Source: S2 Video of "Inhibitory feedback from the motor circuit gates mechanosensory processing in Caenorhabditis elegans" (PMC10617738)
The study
The authors track many freely crawling young adult C. elegans on agarose plates, shine light on individual animals to activate or inhibit chosen neurons, and ask whether the response depends on what the worm is doing at that moment.

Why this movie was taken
It is an example of one worm stimulated during forward locomotion. Strain AML67 expresses the red-light-activated excitatory channel Chrimson in the six gentle-touch neurons (mec-4 promoter). Light was given in open loop, not triggered by behaviour; in these assays it covers the whole body for 3 s every 30 s. The worm is grey on black. Green dot: head. Green line: body centerline. Yellow line: path of a mid-body point over the past 10 s. Red: area lit by red light. Text at upper left appears to name the current behaviour (e.g. "Forward"). The view appears to stay centred on the worm. One panel, 201 frames; no clock or scale bar is visible in the frames checked, and the frame interval is not stated.

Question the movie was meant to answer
What, if anything, does a forward-crawling worm do when its gentle-touch neurons are activated by light?

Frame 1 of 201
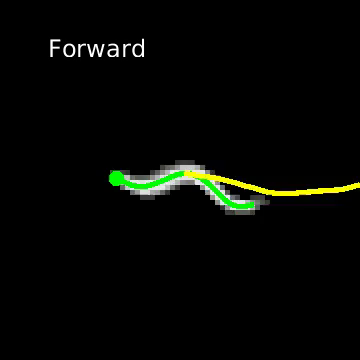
The worm is cruising forward, its touch circuit not yet driven by light. Its body holds shallow alternating bends, and its recent mid-body path stretches back past the tail for more than half a body length in a smooth, gently curving line, so it has made sustained headway without a recent reversal along the visible stretch. No stimulus light falls on it, making this the baseline.

In C. elegans, forward crawling comes from dorsal and ventral body-wall muscles contracting in alternation, in waves that travel from head to tail. B-type motor neurons drive these waves, supported by AVB and PVC interneurons; A-type motor neurons and AVA, AVD and AVE drive backing.

The six gentle-touch neurons normally sense body contact through MEC-4 channels. The anterior cells, ALML, ALMR and AVM, promote reversal, while the posterior PLML and PLMR promote forward acceleration; PVM contributes little on its own. Chrimson bypasses the mechanical step by letting cations in and depolarising the cells directly.

Whole-body light should therefore excite opposing pathways together, somewhat like a plate tap. The experiment asks which wins in a forward-moving worm: backing up, speeding up, pausing, turning or no change.

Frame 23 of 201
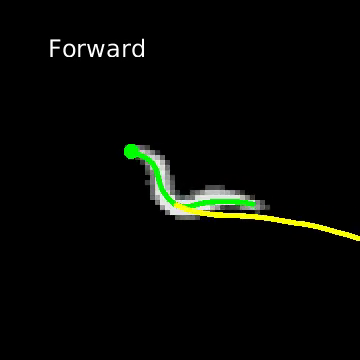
The worm keeps crawling forward without stimulus light and spontaneously adds one unusually deep head bend. Its early bends pass from neck to tail as it advances, the direction expected for forward thrust. Between frames 12 and 16 the head swings sharply to one side, and by frame 19 it is almost perpendicular to the trunk. By frame 23 that bend has reached mid-body, while the head has curved back the opposite way, so a lasting change of course is not yet certain.

The swing probably reflects stronger contraction of head and neck muscle on one side, driven by head motor neurons such as SMD and RMD. In other work, B-type motor neurons sense the bend in front of them and pass it backward, which could explain why the trunk follows the head.

Because this steering arises without Chrimson activation, a deep head bend alone would not demonstrate a touch response later.

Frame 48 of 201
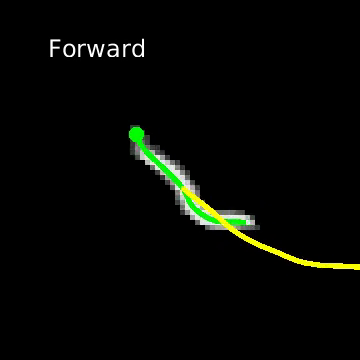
The worm turns its deep head bend into a lasting change of course while still crawling forward without stimulus light. The bend at mid-body in frame 23 reaches the tail by about frame 35, followed by the opposite bend, which reaches the tail by about frame 44. The mid-body path veers toward the side of the original head swing and stays on that oblique heading, settling the earlier uncertainty: the worm steered gradually, without reversing.

Bends on the original side pass mid-body near frames 23 and 44, so one undulation cycle takes roughly 20 frames. That steady head-to-tail order fits continued B-type motor neuron drive, with each segment probably relaying the bend ahead of it as cross-inhibition by D-type neurons relaxes the opposite muscle. By frame 48 the front half is nearly straight and bending is shallower, suggesting a return to ordinary cruising. This rhythm and head-to-tail wave direction are the baseline for judging any touch-neuron response.

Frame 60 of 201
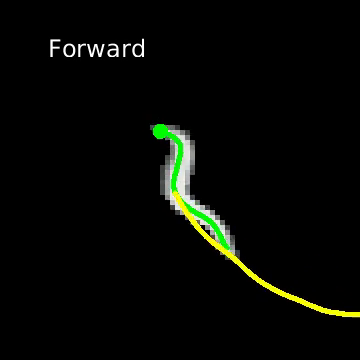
The worm stays in forward crawling with no light on it, and its motor circuit sends another undulation down the body. From about frame 50 the head and neck bend toward the side of the earlier turn; this bend reaches mid-body by frame 60, while the previous bend on that side leaves through the tail near frames 54–56. The opposite bend follows between them, and the mid-body gains roughly a third of a body length. Mid-body timing remains close to the earlier cycle, so forward B-type drive probably continues uninterrupted.

The worm now curves further toward the same side, so the straightening at frame 48 was only a brief phase of the cycle. Unequal head bends probably bias this steering. Between frames 58 and 60 the head flips sharply to the other side, probably through alternating SMD and RMD output. With no Chrimson drive, this is ordinary head swinging, and it may begin the next half-wave.

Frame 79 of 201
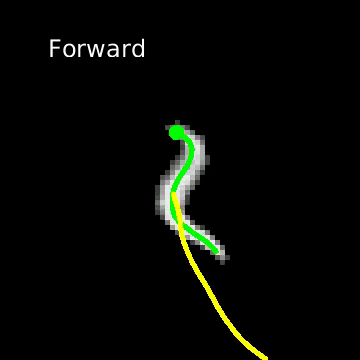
The worm completes another full forward undulation with no stimulus light on it, returning by frame 79 to nearly the same posture it held at frame 60. The head flip seen at frame 60 did begin the next half-wave, as suspected: that bend reaches mid-body around frames 66–69, the rear by frame 73 and the tail by frame 76. The opposite bend, toward the turning side, forms at the head around frame 69 and occupies mid-body by frames 76–79. The cycle now takes about 17–19 frames, slightly quicker than before, and the mid-body gains roughly 0.8 body length, about 40% faster per frame than over the previous stretch. B-type motor neuron drive therefore probably rises a little within the same forward program, showing how much an unstimulated run varies.

The mid-body path keeps curving toward that same side without doubling back. The head swings well across to that side by frame 76 before flipping back by frame 79, which fits a steering bias from unequal dorsal and ventral head-muscle activity, probably through SMD and RMD. The head-to-tail order never breaks, so an abrupt stall or reversed wave under light would stand out.

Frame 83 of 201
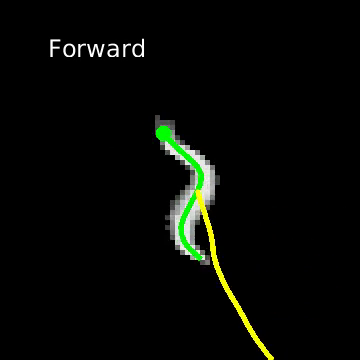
The worm stays in forward locomotion with no stimulus light on it, so its touch neurons are still not being driven by Chrimson. The bend that lay at mid-body in frame 79 slides into the rear by frame 83 as the tail is drawn in behind it. Meanwhile the opposite bend, begun by the latest head flip, grows in the neck and moves back to just ahead of mid-body. Both bends travel from head to tail while the mid-body keeps gaining ground, as expected if B-type motor neurons are still relaying each bend backward.

The timing matches the previous cycle, in which the same half-wave reached mid-body 6–9 frames after the head flip. The newest stretch of path leans slightly away from the turning side, probably the normal weave of the mid-body within a stride rather than a new heading. The front of the worm reaches out nearly straight by frame 83, and the nose may be starting its next swing.

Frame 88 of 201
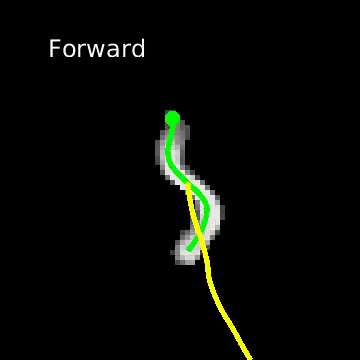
The worm carries its stride straight on with no stimulus light, so this progress comes from its own forward motor circuit rather than from Chrimson-driven touch neurons. The swing suspected at frame 83 is real: from frame 84 the nose comes round toward the turning side, and by frames 86–88 the neck holds a clear new bend. Behind it, the opposite bend passes from mid-body into the rear half, while the older turning-side bend runs out through the tail by about frames 87–88.

All three bends shift tailward together as the mid-body gains roughly a fifth of a body length, the pattern expected if B-type motor neurons keep relaying curvature backward. The new neck bend comes about one cycle after its counterpart near frame 69, so the rhythm is unchanged. The newest stretch of path has not yet curved toward the head's new side, probably because the trunk must still follow the head.

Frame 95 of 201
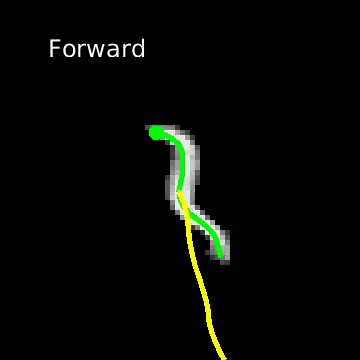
The worm spontaneously throws a deep head bend away from its turning side while the wave behind it keeps driving it forward, still with no stimulus light. The head is nearly in line with the neck at frame 91, then swings sharply across by frame 93, and by frame 95 it lies almost at right angles to the trunk. The cause is probably strong one-sided head and neck contraction through SMD and RMD. This flip comes about 15 frames after the last, slightly sooner than the usual 17–20, so the head's rhythm may vary more than the trunk's.

The turning-side bend passes from the neck to mid-body by frames 93–95, close to schedule, and the opposite bend runs out through the tail. The mid-body gains roughly a fifth of a body length, leaning away from the turning side, so the curve suggested at frame 88 has not appeared. If B-type motor neurons relay this deep bend backward, the worm may steer further that way, without any Chrimson drive.

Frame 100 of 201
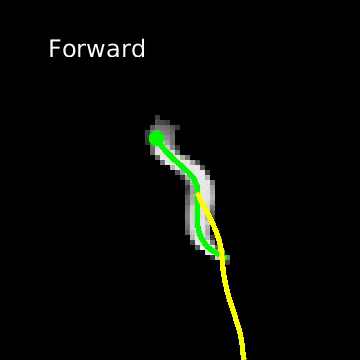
The worm passes its deep head bend back into the trunk and bears further away from its former turning side, still moving forward with no visible stimulus light. That bend slides from the neck at frame 95 to just ahead of mid-body by frame 100, as expected if B-type motor neurons relay curvature backward. Ahead of it, the neck straightens. The turning-side bend moves from mid-body into the rear, and the older bend leaves the tail by about frame 97.

The mid-body gains roughly a fifth of a body length, most of it before frame 98, and then eases to about two thirds of its usual pace. Such dips recur within strides, so any slowing that follows must be judged against them. The newest path angles the same way as the head swing. This supports the steering suggested at frame 95, although a normal weave could still contribute. From frame 99 the nose appears to start back toward the turning side, probably as SMD and RMD output alternates. This spontaneous steering remains part of the baseline, without Chrimson drive.

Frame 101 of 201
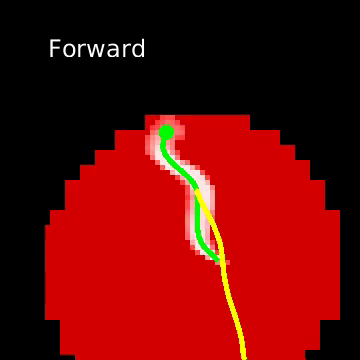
The worm's gentle-touch neurons now receive their first stimulus light, while its motor circuit is still running the forward program. The lit area covers the body from head to tail, including the regions where the anterior ALM and AVM and the posterior PLM cells lie. Chrimson should therefore be opening and starting to depolarise both the reversal-promoting and forward-promoting pathways, although the movie does not show neural activity directly.

No behavioural response is visible yet. The mid-body edges ahead, the trunk bends keep their forward order, and the label still reads Forward. The nose curls further back toward the former turning side, but this swing seemed to begin around frame 99, before the light, and resembles earlier spontaneous head flips, so it is probably not a touch response. Any response still needs signals to pass through the command interneurons and motor neurons to muscle, so one frame is too little to tell which pathway will win.

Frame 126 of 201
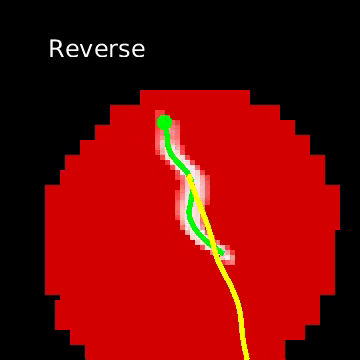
The worm slows, recovers, then stalls and starts to back up while its gentle-touch neurons are still lit, so the reversal pathway appears to be winning. Between frames 103 and 109 the mid-body creeps at roughly half its usual pace, slower than over any equally long stretch before the light, while the bends move back sluggishly. Light shifts this strain toward slower forward states in other work (PMC6054533), so this may be the first response, though the pace had begun easing just before the light.

From frame 109 to 115 the worm regains a brisk forward pace, with B-type motor neurons probably still relaying the wave. Between frames 118 and 122 the wave nearly freezes, with one bend held just behind mid-body when its usual rhythm should have carried it to the tail. The label switches to Reverse at frame 123, and by frame 126 the bends sit slightly closer to the head and the mid-body has dropped back along its own track.

Probably the ALM and AVM cells recruit AVD, AVA and AVE, which drive A-type motor neurons, while AVB and PVC output falls. The slowing and recovery may reflect competition between the two programs. The timing suggests a light response, but one worm cannot exclude a spontaneous reversal.

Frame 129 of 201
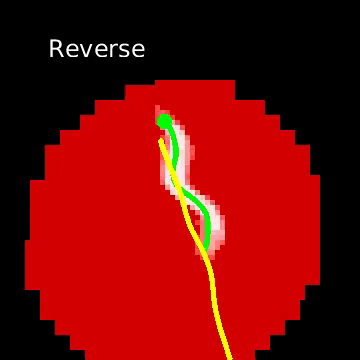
The worm is now in full backward locomotion while its touch neurons stay lit, which strengthens the view that the reversal pathway has won. Its wave has changed direction: between frames 126 and 129 the bend just ahead of mid-body moves into the neck, the opposite bend moves up behind it, and a new bend forms at the tail by frames 128–129. A-type motor neurons, driven by AVA and its partners, are probably launching bends from the rear and relaying them headward.

Mid-body retreats roughly a quarter of a body length in three frames, a distance that took about seven frames going forward. The bends also run well ahead of the old 17–20-frame rhythm. This vigorous backing resembles a touch escape, although a strong spontaneous reversal remains possible. PLM should be lit too, yet no forward push is evident. Its drive through PVC and AVB may be overridden, or it may be weak: in other work, tail light alone slightly reduced sprints in this strain (PMC8827482).

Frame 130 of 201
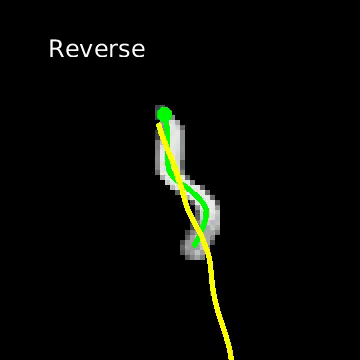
The stimulus light has gone off by frame 130, but the worm is still backing up. Chrimson closes within tens of milliseconds in other work, so the touch neurons are probably losing their direct drive. One unlit frame cannot show whether the reversal now sustains itself: AVA and A-type motor neuron activity, and the muscle contraction already under way, could carry it briefly.

The mid-body retreats roughly another 0.08 body length, keeping its recent pace. The bend behind mid-body shifts slightly headward and deepens while the tail curls to one side, so A-type motor neurons are probably still launching the wave from the rear. The front straightens as the older bend runs out through the head.

The light lasted 29 frames; if that was the stated 3 s, frames are about 0.1 s apart and one undulation takes about 2 s, a normal crawling rhythm. Slowing then began about 0.3 s into stimulation, the stall at nearly 2 s and backing by about 2.2 s. In other work this strain's reversals appear to depend on light summed over about 3 s (PMC6054533), so the delay fits a light response, though a coincidental reversal remains possible.

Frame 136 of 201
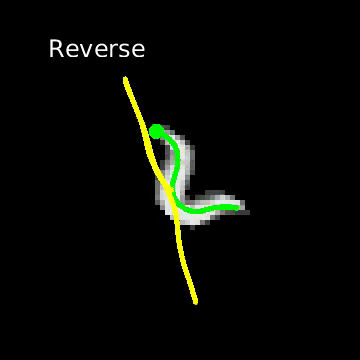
The worm keeps backing for about six frames with the touch neurons unlit, so the reversal now appears to be sustained by the motor circuit itself. If a frame is about 0.1 s, that is some 0.6 s after Chrimson should have closed. AVA and its partners probably remain active and keep driving A-type motor neurons.

The wave still runs tail to head: the bend behind mid-body at frame 130 reaches mid-body by frames 132–133 and the neck by frames 135–136. The tail launches an opposite bend from frame 132, which deepens and moves up behind mid-body, leaving the tail almost at right angles to the front trunk by frames 135–136. This may redirect the retreat off the old track.

Mid-body backs roughly a third of a body length. Its pace eases from about 0.08 to below 0.06 body length per frame, but it is still retreating between frames 135 and 136, faster than it usually crawled forward. The reversal is therefore slowing without yet ending.

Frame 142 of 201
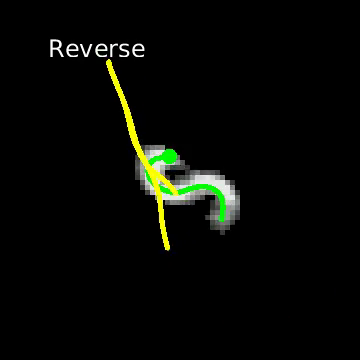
The worm keeps backing with its touch neurons unlit, then nearly stalls as the head folds into a deep bend, so the escape may be shifting from retreat to turning. The mid-body retreats roughly another fifth of a body length by frame 140, a little slower than before. Its path now leaves the old track toward the tail, confirming the redirection suggested earlier.

The wave still runs headward. The deep bend behind mid-body moves into the front half as the tail curls into an opposite bend by frames 138–140, as expected from A-type motor neuron drive. From frame 140 the mid-body barely moves, while by frame 142 the head hooks back toward the trunk and the tail uncurls slightly.

In other work, long touch-evoked reversals often end in an omega turn, with the RIV and SMD head motor neurons implicated in the ventral head bend that starts it (PMC3614513). This may be one starting, but the label still reads Reverse, and the arriving headward wave could explain part of the hook.

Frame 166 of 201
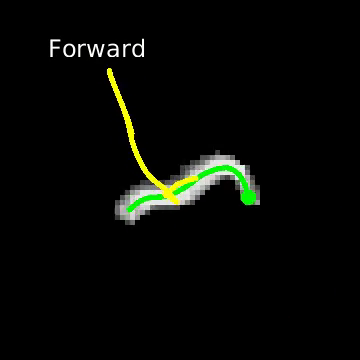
The worm completes an omega-like turn with its touch neurons unlit, then resumes forward crawling in a new direction, confirming the turn suspected at frame 142. The head folds until it meets the rear trunk at frame 144, and the body stays closed in a loop until about frame 150. The head then slides past the tail around frames 151–154 and leads away, while the rear unfolds behind it.

The deep bend now travels tailward, from neck to mid-body, through the rear by about frame 162 and out near the tail by frame 166, so the headward wave has given way to forward drive. Probably AVA and A-type output falls as AVB and B-type output recovers, with SMD and RIV deepening the initial bend; ventral side cannot be resolved here.

Mid-body barely travels until about frame 158, then advances at roughly a right angle to its pre-reversal heading. By frame 166 a new neck bend restores alternation. Light on these neurons also raises turning in other work, peaking about 5 s after the stimulus (PMC6054533); this turn falls about 4–6 s after light onset. Reversal then turn thus resembles a full touch escape, though a spontaneous sequence remains possible.

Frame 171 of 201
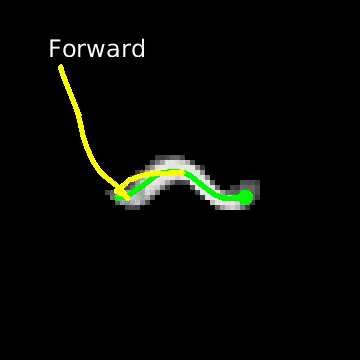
The worm has re-established ordinary forward undulation after its turn, with its touch neurons still unlit. The neck bend present at frame 166 reaches mid-body by frames 170–171. The bend behind it moves out toward the tail, whose small hook straightens as it is drawn in. Meanwhile the head uncurls and then bends the opposite way from about frame 169, starting the next half-wave.

This head-to-tail order suggests that AVB-supported B-type motor neurons again relay curvature backward, with SMD and RMD probably alternating the head swings. No return of the A-type wave is evident.

Mid-body gains roughly a quarter of a body length in five frames, at least its pre-stimulus pace, so the escape leaves no obvious sluggishness. Whether it is genuinely faster needs a full stride to judge. The path still leads well away from the old track, but its newest part curves back slightly toward the former heading, perhaps only the normal stride weave.

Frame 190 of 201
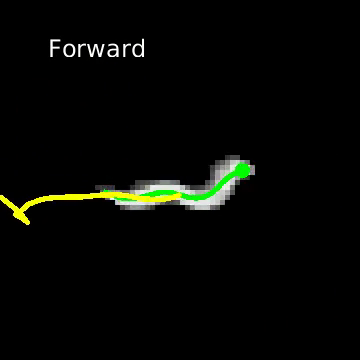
The worm holds its forward program for a full stride after the turn, but its initial vigour fades, with its touch neurons still unlit. Bends keep running head to tail: the neck bend of frame 171 reaches mid-body by about frame 177 and the rear by frames 184–187, with the opposite bend following it to mid-body. B-type motor neurons therefore probably still relay the wave, in a cycle of about 16 frames, slightly quicker than before the light.

Mid-body gains about 0.6 body length overall, close to the pre-stimulus pace. However, it moves fastest until frame 177, above baseline, then slows to about 60% of that speed by frame 190, a little below baseline, as the trunk bends flatten. Shallower bends may give less thrust; fading arousal after the escape is another possibility.

The slight curve at frame 171 was only a brief weave, since the path then runs nearly straight. Around frames 184–187 the head swings almost perpendicular to the trunk, and by frame 190 that bend moves back behind the neck, so spontaneous steering by SMD and RMD has probably resumed.

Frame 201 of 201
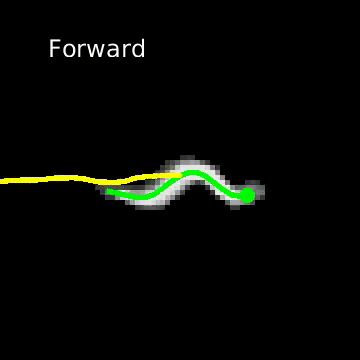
The worm keeps crawling forward in regular undulations, without regaining the burst of speed that followed the turn. From frame 192 the head swings across to the other side, and the new neck bend deepens and moves back to just ahead of mid-body by frame 201. The bend in front of mid-body at frame 190 passes into the rear, as expected from B-type relay. The nose starts its next swing by frame 201.

Mid-body gains a little over a quarter of a body length, holding a steady pace about three quarters of the typical pre-stimulus one. The front bends deepen without a clear gain in speed, so shallow bends alone may not explain the slowing; fading arousal or ordinary variation remains possible.

No second backward wave appears after backing ended near frame 140, about 60 unlit frames (probably 6 s). In this worm, touch-neuron illumination was followed by a stall, reversal, omega-like turn and new heading, consistent with the anterior pathway dominating. One unrepeated trial still leaves coincidence possible.

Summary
Forward crawling depends on bends relayed from head to tail, probably by B-type motor neurons; backing reverses the wave, probably through AVA and A-type motor neurons. Light on the body opens Chrimson in both anterior touch cells, which favour backing, and posterior ones, which favour forward movement.

Before light (frames 1–100), the worm crawled forward in cycles of about 17–20 frames, steering gradually without reversing. Light was on in frames 101–129, so a frame is about 0.1 s if the pulse lasted 3 s. The worm slowed to about half its pace in frames 103–109, recovered by 115, nearly froze by 122 and was backing from about 123. By frame 129 bends clearly ran tail to head. Backing outlasted the light until about frame 140. The head then folded in, the body closed into a loop (144–150), and the worm emerged in an omega-like turn. From about frame 158 it advanced on a new heading, and it kept crawling forward to frame 201.

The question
This worm slowed soon after light onset, recovered, then at nearly 2 s stalled, reversed, made an omega-like turn and crawled off at roughly a right angle to its earlier heading. Frames 103–115 show the slowing and recovery, 118–129 the switch into reversal, 130–140 the continued backing and 142–166 the turn and forward recovery.

The movie answers the question partly. The sequence is clear, and the reversal begins during light after about 100 frames without one. It fits population data: light on this strain raises reversals and later turning, and animals raised without retinal do not respond (PMC6054533). However, this is one trial in one worm. A companion movie of the same strain shows a reversal before its light came on, so coincidence remains possible. Those open-loop assays also mixed 80 µW/mm² pulses with 0.5 µW/mm² control pulses (PMC8827482), and the movie does not state which this was. Neural activity was not recorded, so anterior pathway dominance is inferred.

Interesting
1. Lasting reversal came about 2 s into the light, after an early slowing and recovery. In other work, reversals of this strain appear to integrate about 3 s of drive (PMC6054533), while in a companion movie direct AVA activation turned a turning worm into a reversing one in about 0.5 s. The delay may therefore arise upstream of AVA, although that worm was already turning. The delay is clear; its cause, and whether the brief slowing was a response, are uncertain. Strong PLM competition is less likely, since tail light alone slightly reduced sprints in this strain (PMC8827482). Varied intensity and no-retinal worms, with AVA and AVB calcium imaging, would test this.

2. Backing continued for about 1 s after light-off; it peaked at more than twice the forward pace under light and still averaged about one and a half times that pace afterwards. The command circuit may hold the reversal state once triggered. I am fairly confident of persistence, less of its mechanism. Varying pulse length and silencing AVA at light-off would test it.

3. The omega-like turn went toward the same side as the gradual pre-stimulus steering. A shared ventral bias in head and neck motor output could link them, but one match may be chance. Many trials with the vulval side identified, plus SMD or RIV ablation, would test this.

